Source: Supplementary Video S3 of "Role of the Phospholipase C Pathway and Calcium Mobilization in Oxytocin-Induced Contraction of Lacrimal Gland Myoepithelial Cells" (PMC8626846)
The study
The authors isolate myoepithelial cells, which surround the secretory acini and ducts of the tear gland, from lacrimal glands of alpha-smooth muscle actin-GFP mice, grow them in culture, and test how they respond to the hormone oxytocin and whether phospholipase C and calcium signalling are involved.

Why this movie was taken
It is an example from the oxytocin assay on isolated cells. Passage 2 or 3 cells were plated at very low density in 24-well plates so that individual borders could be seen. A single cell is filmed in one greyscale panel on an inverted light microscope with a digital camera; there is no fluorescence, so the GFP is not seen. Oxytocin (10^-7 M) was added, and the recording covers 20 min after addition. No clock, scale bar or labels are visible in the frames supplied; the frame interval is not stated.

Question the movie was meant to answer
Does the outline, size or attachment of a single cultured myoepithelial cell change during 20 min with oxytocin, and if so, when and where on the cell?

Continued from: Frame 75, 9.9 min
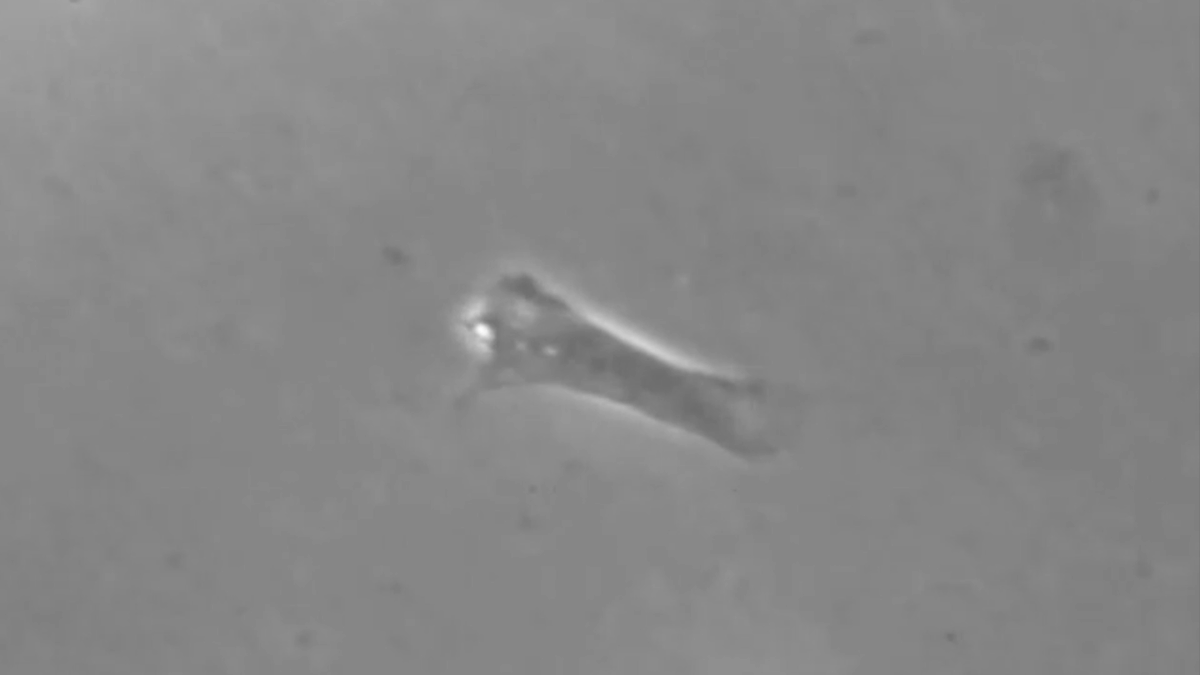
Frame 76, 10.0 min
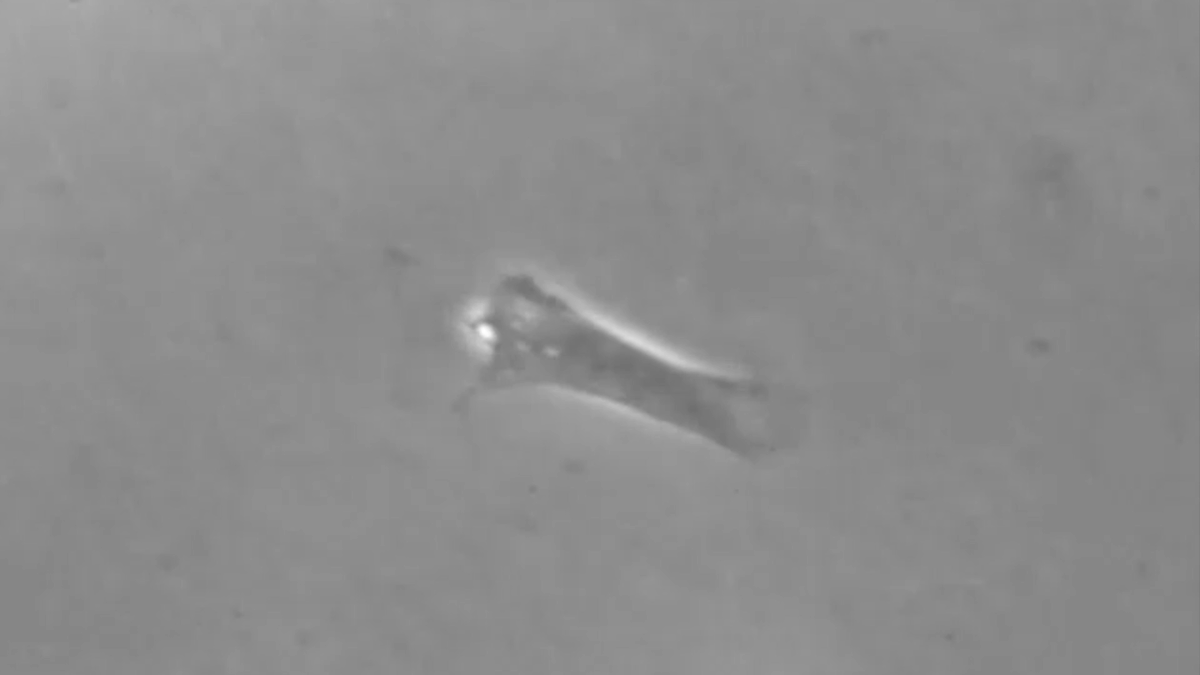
The myoepithelial cell edges in slightly further at its released end over these few seconds. The refractile bulge left by the lost taper shifts toward the body by rather under 1% of the cell's length, keeping its compact shape and fine outer point. The nearby inclusions and the peaked corner move only about a third as far, and specks on the dish do not move, so this is probably a small continuation of the same slow pull. Over so short an interval its rate cannot be read reliably.

The remaining anchors still hold. The peaked corner and concave flank largely keep their positions, and the side process, short and thin, still reaches its outer contact. At the broad end the thin lamella is slightly clearer around the blunter lower corner, as it has been several times before, so this is probably contrast or reversible ruffling rather than spreading. The cell therefore stays polarised, with its narrow end released and its broad end attached, and there is no sign of re-extension.

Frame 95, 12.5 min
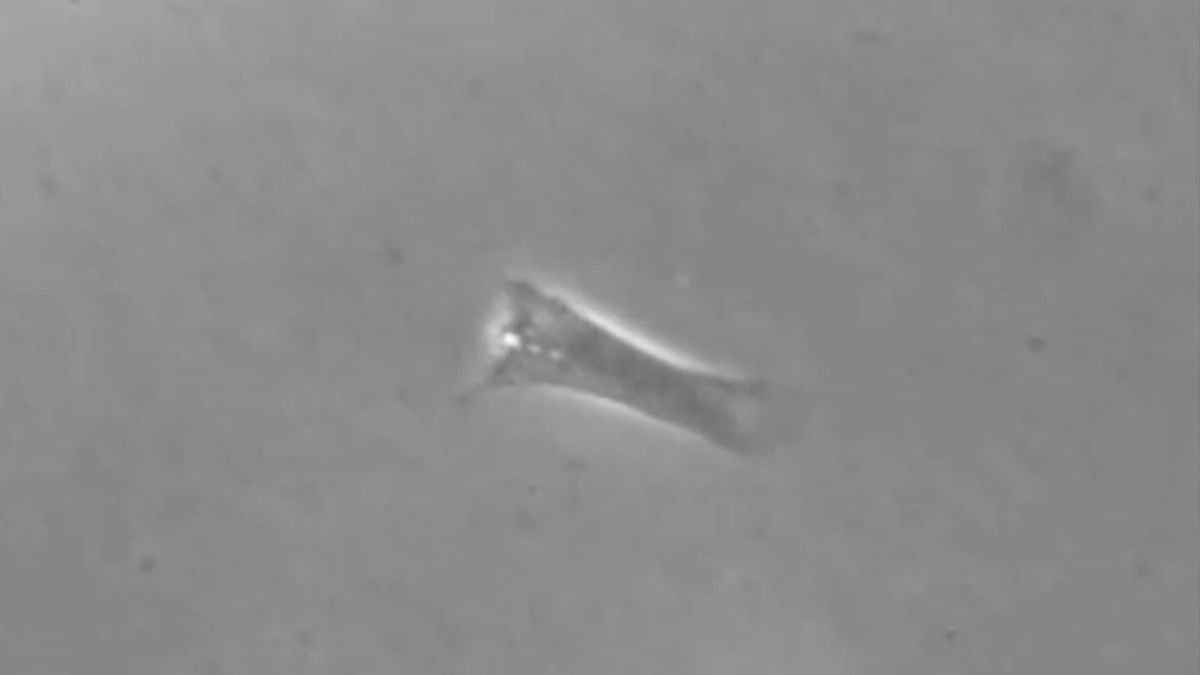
The myoepithelial cell goes on absorbing its released narrow end, shortening by about 5% more. Much of this comes between about 10.4 and 11.2 min, after which the pull settles to roughly 1.5% of the cell's length per minute. The refractile bulge shrinks and flattens into a shallow margin strung between the peaked corner and the side process. The cell is probably reeling in the remaining cytoplasm, membrane and cortex of the lost taper, so the bulge was not a bleb about to pinch off.

The pull now reaches past the taper into the cell body. The vesicle-like inclusion nearest the bulge is carried about 3% of the cell's length toward the broad end while its neighbour hardly moves, so the gap between them closes by about a third. The cytoplasm here is being compressed. The peaked corner also draws in slightly and flattens, and the side process straightens into a clearer spike whose foot has shifted a little inward, as if both now carry more of the load. The concave flank and broad-end corners still hold.

Continued inward movement more than three minutes after the fast release weakens simple elastic recoil, but slow viscous relaxation remains possible, as does a cause other than oxytocin.

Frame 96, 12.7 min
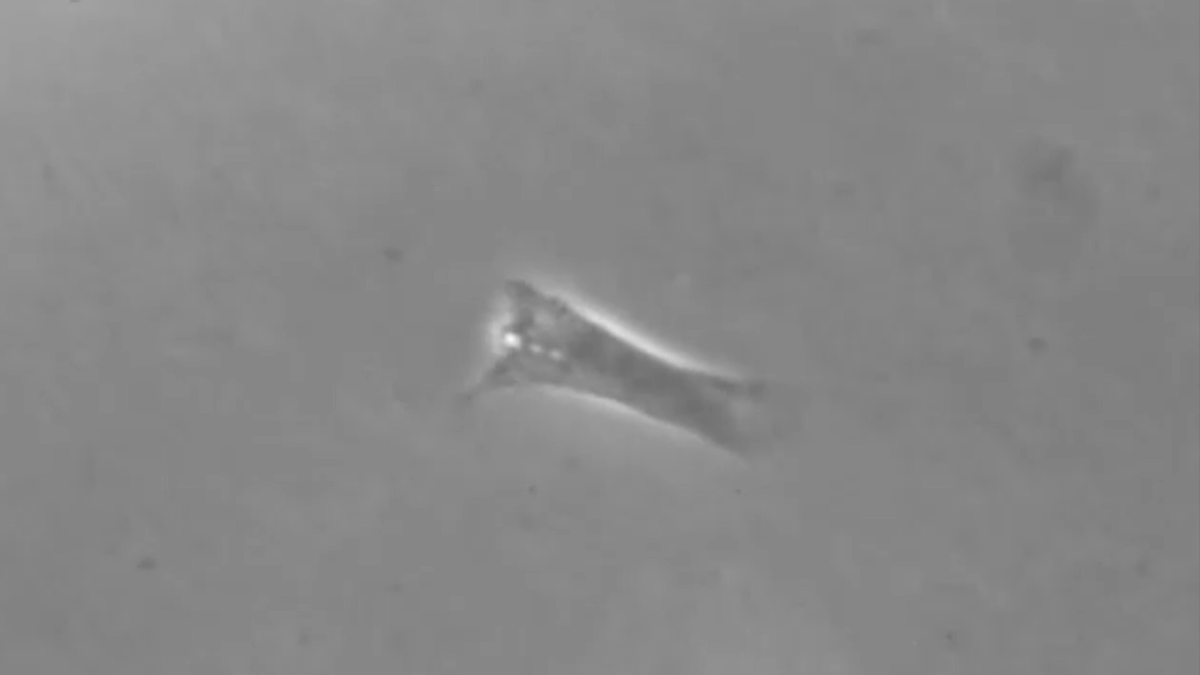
The myoepithelial cell does not shorten measurably over these roughly 8 seconds. The bright remnant of the lost taper keeps its distance from the row of vesicle-like inclusions, and the shallow margin between the peaked corner and the side process stays put. Both anchors hold, and so do the flanks. This fits the slower pull seen by 12.5 min, although so short an interval cannot show whether contraction has ended or is only balanced by the remaining adhesions.

At the broad end, the lamella looks a little paler and the lower corner merges less with it, ending in a cleaner point. The same change has come and gone several times without the corners moving, so it is probably contrast or slight reversible ruffling, not the start of release there. The cell remains shortened and has not begun to re-extend its narrow end.

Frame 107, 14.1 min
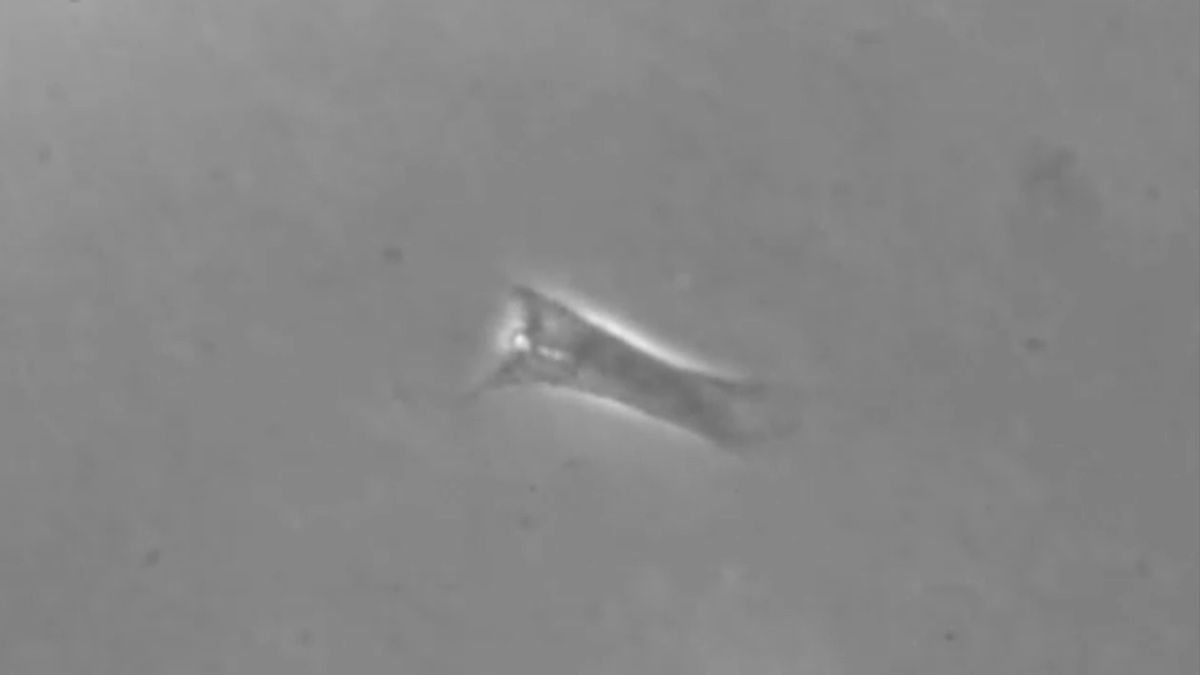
The myoepithelial cell is still reeling in its narrow end, slowly and at an even pace, by roughly 2% of its length over these 1.4 minutes, while stationary specks on the dish show that this is not field drift. The slowing by 12.5 min was therefore not a full stop.

The pull works through the cell body as well as the lost taper. The nearest vesicle-like inclusion travels toward the broad end as far as the bright remnant of the taper does, and closes on its slower neighbour until the two nearly touch. The peaked corner draws in by about 1% of the cell's length. The side process looks thinner and fainter at its outer end, perhaps because it is being stretched or its contact is weakening, but it has not clearly detached. At the broad end the lower margin of the lamella also draws in, by roughly 2-3% of the cell's length, and its corner becomes blunter, while the upper corner stays put.

Slow shortening nearly seven minutes after the tip gave way, with the contents being compressed, fits sustained low-level actomyosin tension working against the remaining adhesions. Slow viscous relaxation could look the same.

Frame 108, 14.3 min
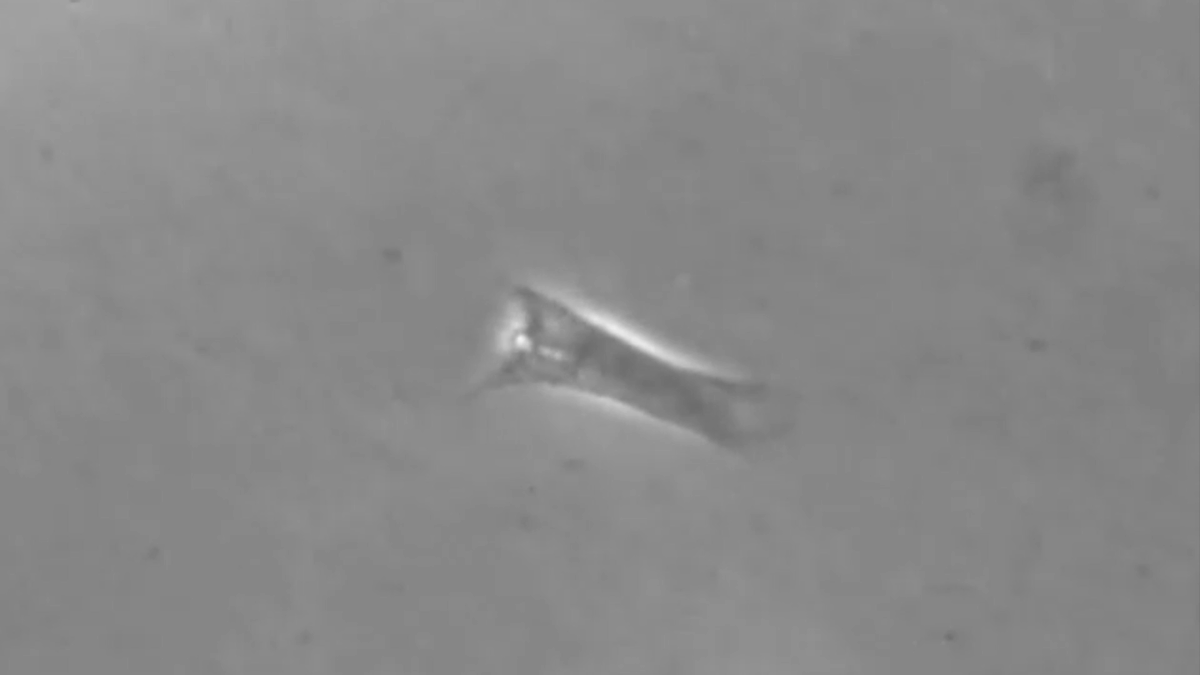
The myoepithelial cell does not shorten measurably over these roughly 8 seconds. The bright remnant of the lost taper keeps its distance from the vesicle-like inclusions, and the peaked corner and both flanks hold. At the slow rate of the preceding minute, so short an interval would add too little movement to detect, so this does not show that contraction has ended.

The side process is darker and easier to follow again, running as a thin, straight spike to about the same outer point. Its fainter look at 14.1 min was therefore probably mostly contrast, which weakens my suggestion that its contact was failing. It probably still helps anchor the narrowed end against the remaining tension.

At the broad end, the lamella still bridges its two corners with no clear advance or withdrawal. The cell thus stays shortened but attached, with no sign that it is relaxing or spreading back into the territory it gave up.

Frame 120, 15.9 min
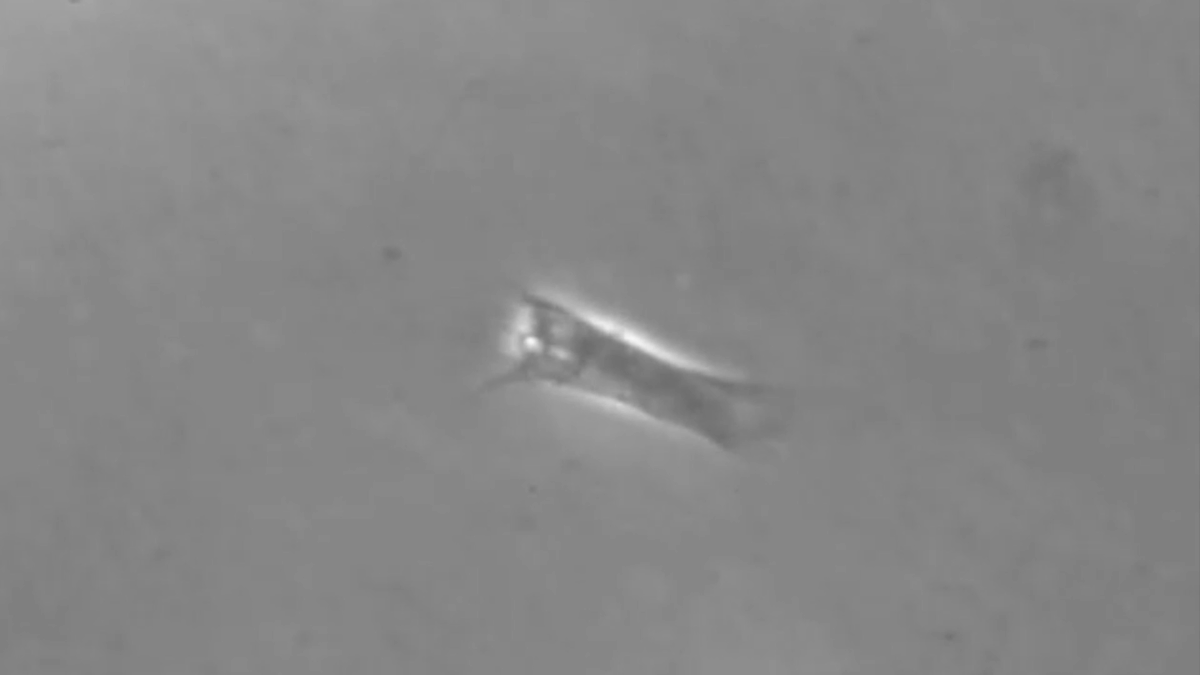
The myoepithelial cell is still shortening, by about 2% of its length over these 1.6 minutes, and its whole narrow end is now being pulled toward the broad end. The bright remnant creeps inward steadily, and the vesicle-like inclusions, now merged into one elongated bright body, move the same way, while a nearby speck on the dish stays put. The compression of the cell body that was under way by 14.1 min is therefore continuing.

The peaked corner also moves in, toward the opposite flank, and the side process looks shorter, its visible tip drawn closer. These two anchors are probably slipping or being remodelled under load. I was therefore too confident at 14.3 min that the process was holding, although fading of its thin outer end could exaggerate the change.

The broad end stays attached. Steady movement of the contents fits sustained actomyosin contraction better than absorption of slack membrane alone, but slow tail retraction remains possible.

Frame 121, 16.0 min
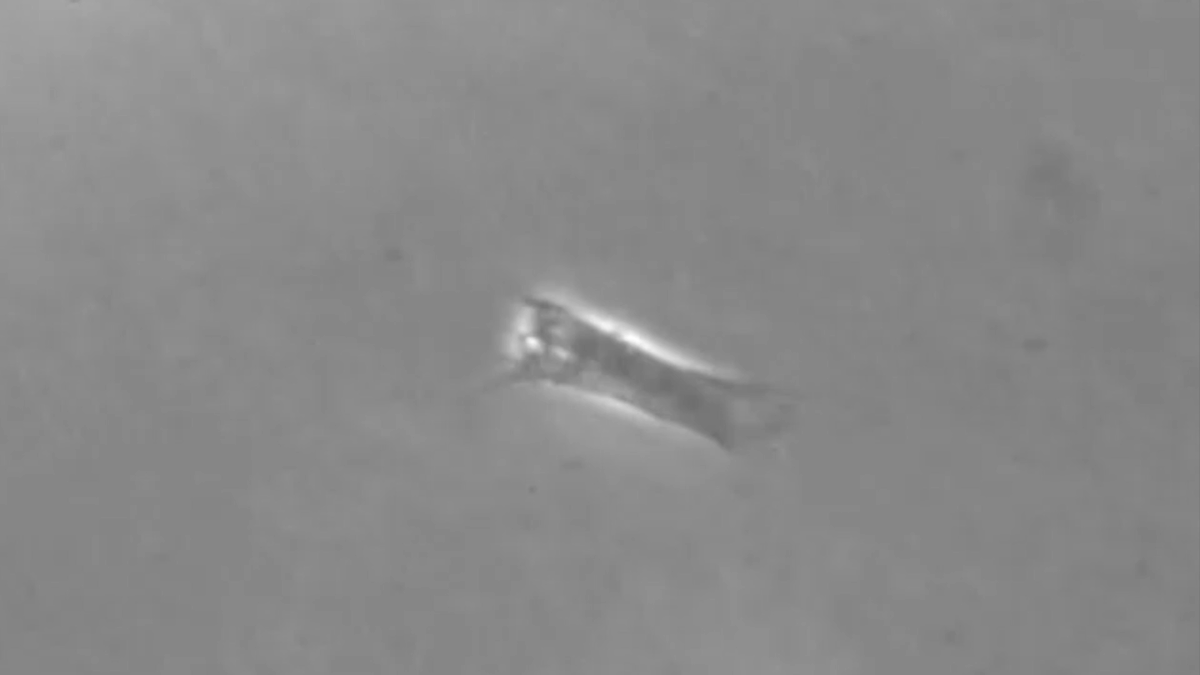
The myoepithelial cell does not shorten measurably over these few seconds. The bright remnant of the lost taper and both flanks keep their positions within the jitter of specks on the dish. The peaked corner looks slightly blunter and may have drawn in by up to about 1% of the cell's length, continuing its earlier inward drift. At the slow rate of the previous minute and a half, so brief an interval would otherwise add almost nothing, so this does not show that contraction has stopped.

The side process is fainter, but a trace of it still runs outward at least as far as before. Some of the shortening I described at 15.9 min may therefore have been fading of its thin outer end, and it may still hold a contact there. The vesicle-like inclusions look less sharply separated without moving, probably from a slight focus change.

At the broad end, the lamella's rounded rim is clearer and still spans its two corners, so this attachment persists while the narrow end stays drawn in. The cell shows no sign of relaxing or re-spreading.

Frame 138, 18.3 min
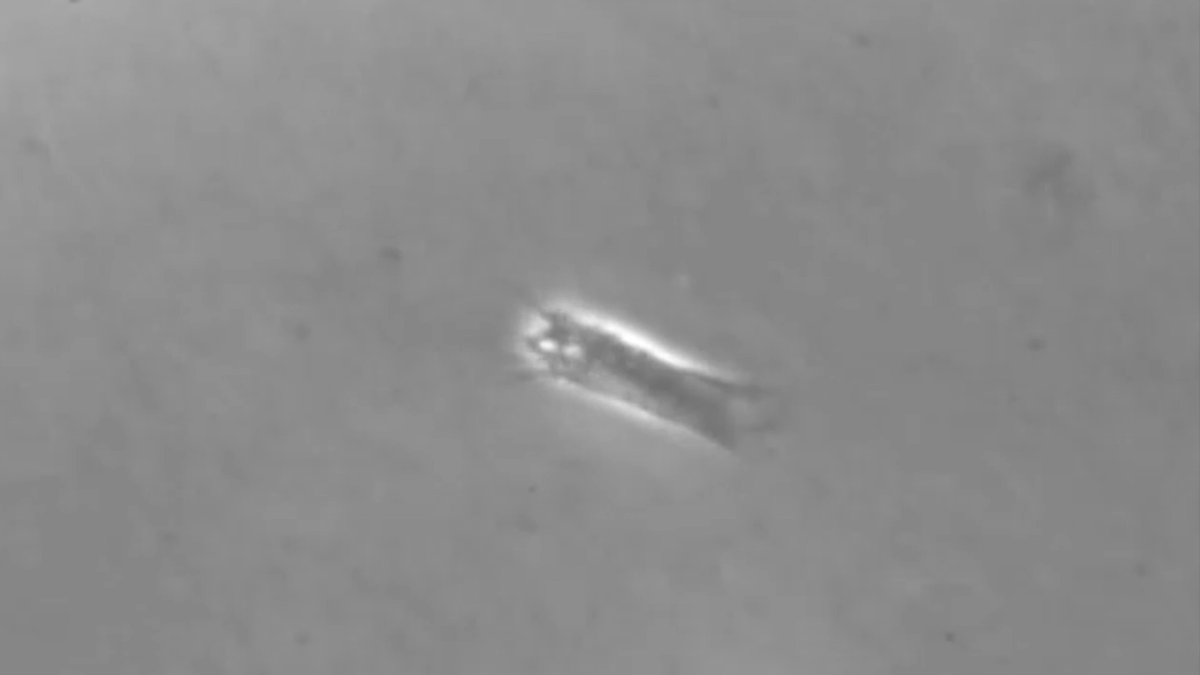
The myoepithelial cell is still shortening steadily, by roughly 5% of its length over these 2.3 minutes, and its narrow end is now narrowing as well. About 3% comes from the narrow end and the rest from the broad lamella, whose rim has drawn in by about 2%. The vesicle-like inclusions travel toward the broad end almost as far as the blunt margin, while nearby specks on the dish stay put, so the cell body itself is being drawn along. The peaked corner moves inward and loses its point, leaving a very fine line that runs outward toward its former position, probably a retraction fibre still tied to the old contact. The side process shrinks to a faint stub, most clearly after about 17.1 min. These anchors are probably now giving way, as I suspected at 15.9 min.

The brighter halo along the flanks suggests the cell is thickening as its outline shrinks, unless focus has shifted. At the broad end both corners persist, so it remains the main attachment.

Continued transport of the contents fits sustained actomyosin contraction, with oxytocin a plausible but untested cause.

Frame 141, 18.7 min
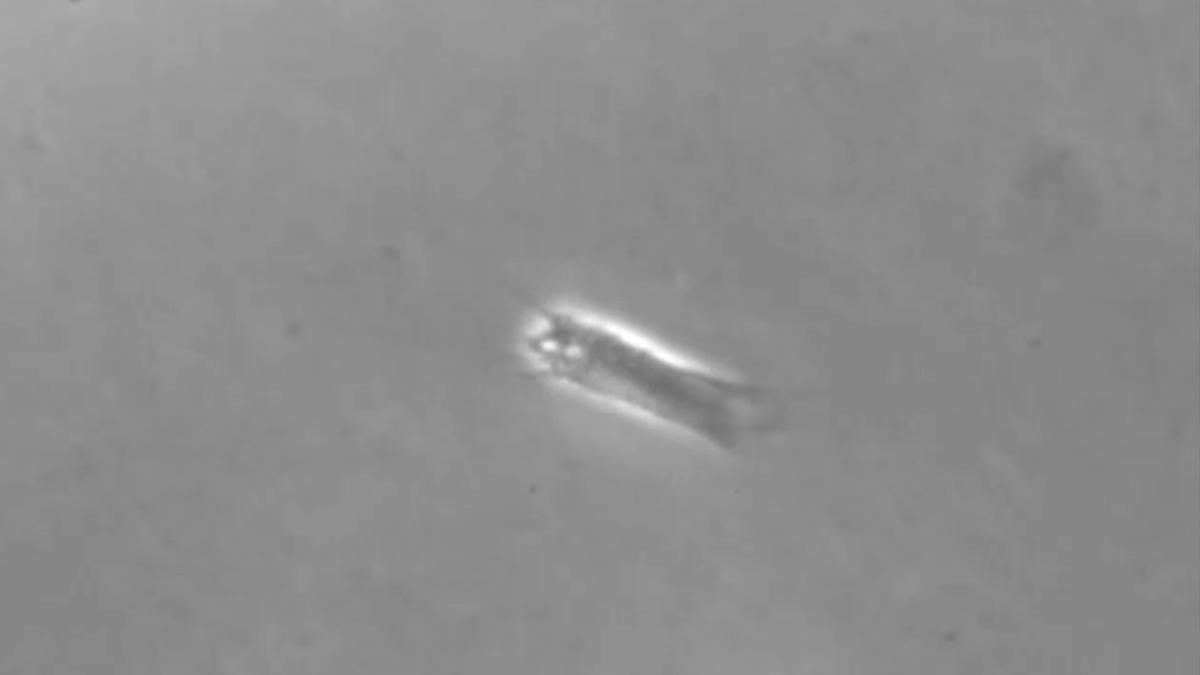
The myoepithelial cell is probably still creeping inward at its narrow end, by about half a percent of its length over these roughly 25 seconds. The blunt end and the vesicle-like inclusions shift together by slightly more than the specks on the dish, while both flanks hold. That is close to what can be measured, but it matches the slow pull of the preceding minutes, so contraction has not clearly stopped.

The side process is now barely traceable, but its base has not moved, so this fading is not new evidence of detachment. At the broad end, the lamella's rim still bridges the two corners and keeps the slightly drawn-in position it reached by 18.3 min. A very faint thread now seems to run outward from the corner on the more strongly haloed flank. It could be a retraction fibre still tethered to the plastic or a fine filopodium, but it is close to the limit of contrast. The cell remains anchored mainly at its broad end, with no sign of relaxing or re-spreading.

